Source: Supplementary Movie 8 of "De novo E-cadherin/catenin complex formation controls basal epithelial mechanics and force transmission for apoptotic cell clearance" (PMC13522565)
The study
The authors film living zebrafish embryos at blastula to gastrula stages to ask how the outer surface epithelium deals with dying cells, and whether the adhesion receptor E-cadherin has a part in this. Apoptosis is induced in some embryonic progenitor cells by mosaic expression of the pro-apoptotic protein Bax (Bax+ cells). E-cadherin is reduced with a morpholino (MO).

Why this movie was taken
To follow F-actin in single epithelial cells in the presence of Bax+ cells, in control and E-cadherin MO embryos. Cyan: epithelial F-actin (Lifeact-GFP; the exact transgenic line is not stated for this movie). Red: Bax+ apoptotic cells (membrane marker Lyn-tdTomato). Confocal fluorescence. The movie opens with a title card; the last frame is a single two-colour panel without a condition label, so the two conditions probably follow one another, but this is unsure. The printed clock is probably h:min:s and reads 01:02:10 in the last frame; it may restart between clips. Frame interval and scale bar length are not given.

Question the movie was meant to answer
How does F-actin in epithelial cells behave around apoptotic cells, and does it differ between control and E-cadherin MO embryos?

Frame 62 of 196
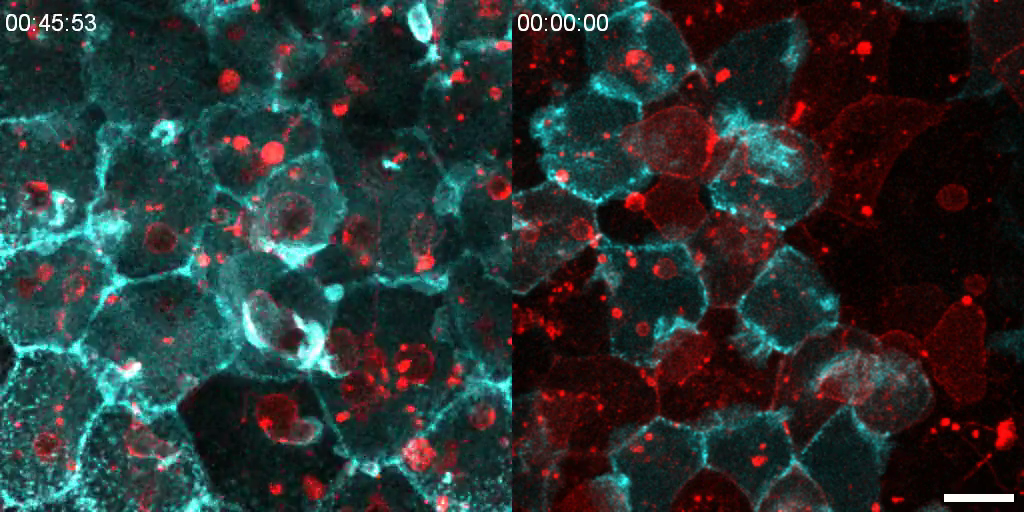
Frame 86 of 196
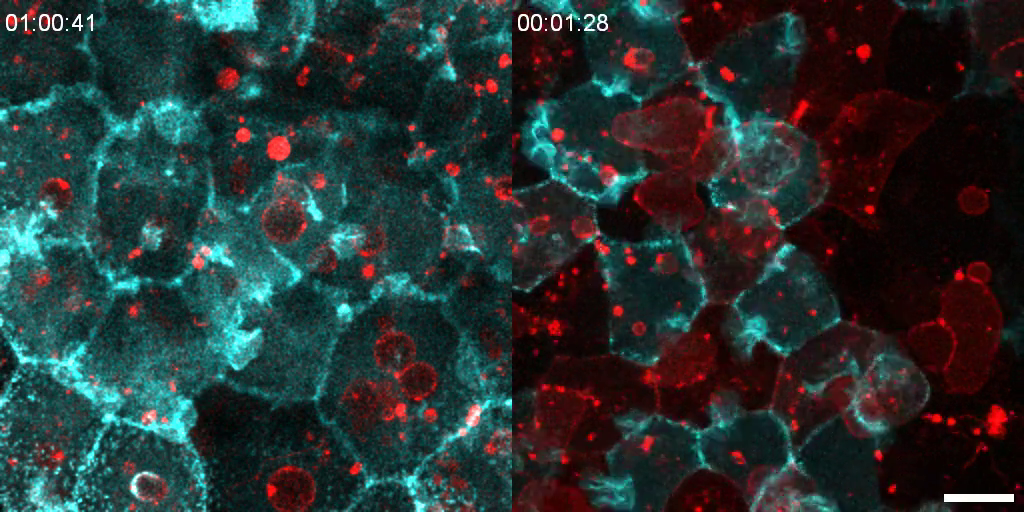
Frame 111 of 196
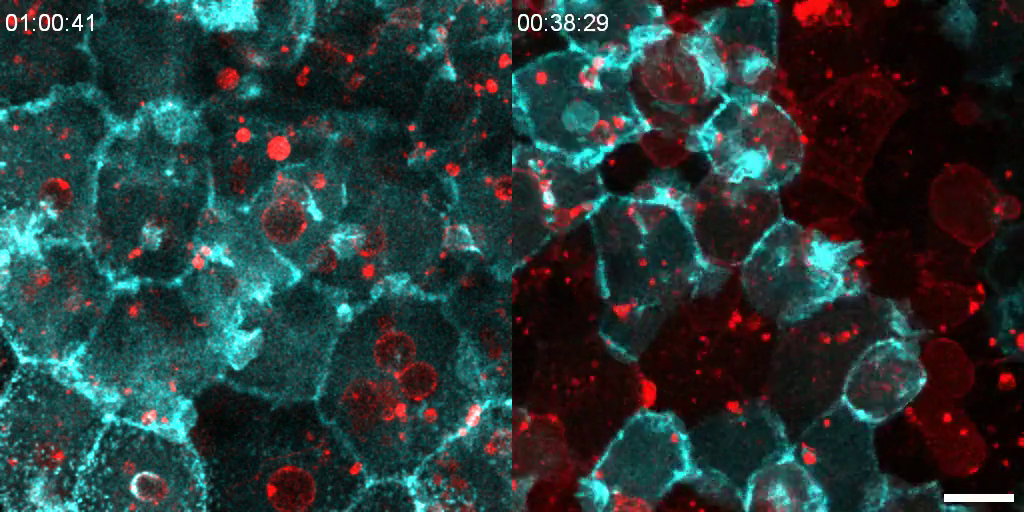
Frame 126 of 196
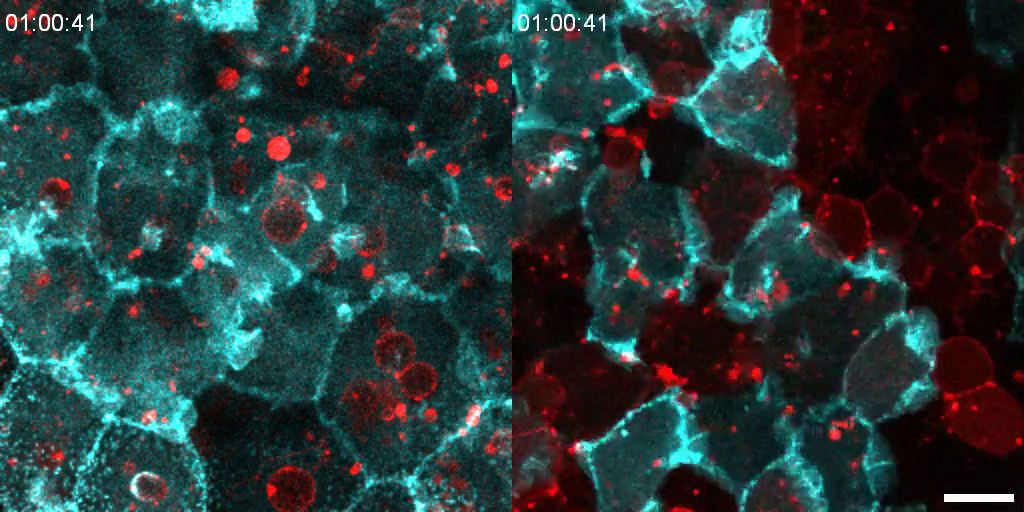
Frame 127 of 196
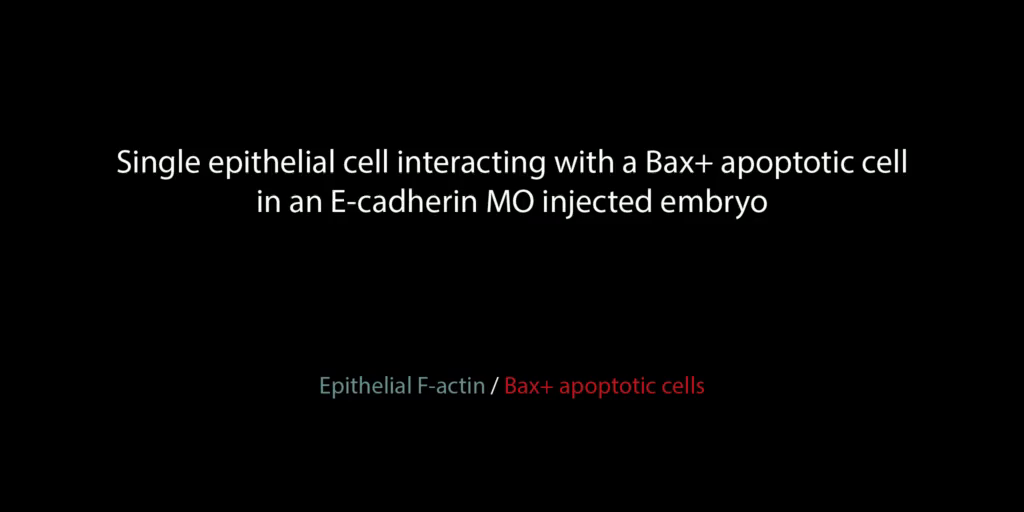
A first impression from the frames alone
With E-cadherin reduced, a protrusion stalls at about half coverage for over half an hour and then collapses. Seen: the fan covers about half the target's face from 13 to 50 min without encircling it, condenses to a clump by 53 min and leaves the target almost uncovered by 55 min, while the cell ruffles on the opposite margin. Established: cups need both actin drive and receptor engagement to advance. Inference: adhesion could be the step needed to pass the target's equator, with sensing and actin assembly separable from it. Target size is a confound.

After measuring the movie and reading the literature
A stalled actin cup lets go of its target
In one fish embryo with little E-cadherin, one skin cell held a patch of actin against a large dying cell for about 40 minutes without surrounding it, then let go; the authors already show this very cell as a stalled engulfment.

When a surface epithelial cell eats a dying neighbour, it pushes an actin-rich cup around it until the rim closes. The first reader saw, in an embryo with reduced E-cadherin, a cell that spread actin over about half of a large dying cell, stayed there, and gave up.

What cannot be tested here comes first. The cause needs E-cadherin rescue, size-matched controls in full 3D, and loss of E-cadherin from the epithelium alone. These files allow none of them.

The event is real in this one cell. The target, about 18 um across, comes under the cell at 9 min. From 11.8 to 50.3 min bright actin covers on average 0.50 of its face at the lowest of three thresholds (less at higher ones) and never more than 0.47 of its rim. It drops to 0.15 at 53.3 min and 0.03 at 56.2 min with the target still in view. Repeated frames and fading are excluded. The image is a 4 um-deep projection, so the target's equator cannot be located.

The long plateau does not repeat. The second measured cell in the E-cadherin-reduced condition reached 0.38-0.46 for three frames only, then wavered lower and was bare by 35.5 min. So cups that never encircle and are later released are seen in 2 of 2 cells, both in figures the authors chose, and the half-hour plateau in 1 of 2.

Controls help only a little. A small control cup closes fully (rim 1.0), but also reads near 0.5 in other frames. One control target of similar area reached 0.67-0.75 of its rim, never 1.0, and left no visible phagosome. Size therefore remains a confound.

The 'adhesion to pass the equator' idea is too narrow. The source shows that target E-cadherin is dispensable while the epithelium's own is needed even for lipid targets. It attributes failure to lost alpha-catenin coupling and excess Myosin II, with blebbistatin rescue. Supplementary Fig 6 shows smaller epithelial cells and basal Myosin II near dying cells, so rounding may help the release.

None of this is new. Supplementary Fig 2G is made from this clip, with arrowheads on this cell at 10 and 26 min, and its legend says 'stalled phagocytic cups'; Fig 2H is the second cell. Text and reviewer reply separate actin start from cup progression. A half-engulfment bottleneck is known in other phagocytes. What is left is a time course from two cells that disagree on plateau length.

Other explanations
These overlap, so the figures do not sum to one. 1) Target size alone (about 15%). FOR: targets of about 15 and 18 um, while clear control cups and phagosomes measured are about 11-14 um; MO targets are larger on average; half-engulfment bottleneck known. AGAINST: 1 control target of similar area (17-19 um equivalent) had 0.67-0.75 of its rim occupied at T100 in frames 59-64, but it never reached 1.0 and no phagosome was seen there after 52 min, so it does not prove uptake; DECMA-1 blocks uptake of targets up to 8 um too. 2) Ruffle or pushing arm rather than a cup (about 15%). FOR: ragged, mobile, one-sided; basal ruffles occur without targets. AGAINST: in cell 1 it stays on the target for about 40 min; arms are reduced in MO. 3) Focus or projection artefact for the final loss (about 5%). FOR: 4 um slab. AGAINST: both outlines stay visible as actin condenses. 4) Cell rounding pulling the cell off (about 25% contribution to release). FOR: MO cells touching Bax+ cells have smaller apical areas (Supp Fig 6B; text); cell 1 rounds up. AGAINST: the plateau precedes release.

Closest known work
PMC13522565 (source, opened): same cell and same reading; what is left is only the coverage time course and the release. PMC2991294 (opened): mechanical bottleneck around half engulfment, complete or stalled uptake; same idea, but model and Fc-receptor COS-7 cells with 1.5 and 3 um radius beads, no cadherin. PMC7262594 (opened at searched words only): fly macrophages in vivo; no stalled-cup match in the passage returned. Not opened, abstracts only: PMC8585483 (myosin forces in macrophage cups), PMC10313764 (Mertk calcium; delayed cup extension and closure). The integrin beta-2 clutch is cited in the authors' reply; those papers were not opened.

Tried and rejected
Repeated or spliced frames: rejected. Bleaching or display scaling: rejected. Fixed half-coverage plateau as a general MO trait: not supported by cell 2 (a first try failed with a script error). The lower-right MO neighbour ringed with cyan for most of the clip: looks like a small epithelial cell's junctional outline, not a cup, a visual judgement that was not tested. Control dark cell: Lifeact too weak, coverage near 0, not used. The measure finds encirclement when visible: 1.0 of rim in a small control target at frames 50 and 51, T100, although that cup reads only 0.50-0.53 at frames 44 and 48, so control coverage fluctuates too. Thresholds are not strictly comparable between panels (median green 44 in control, 16 in MO).

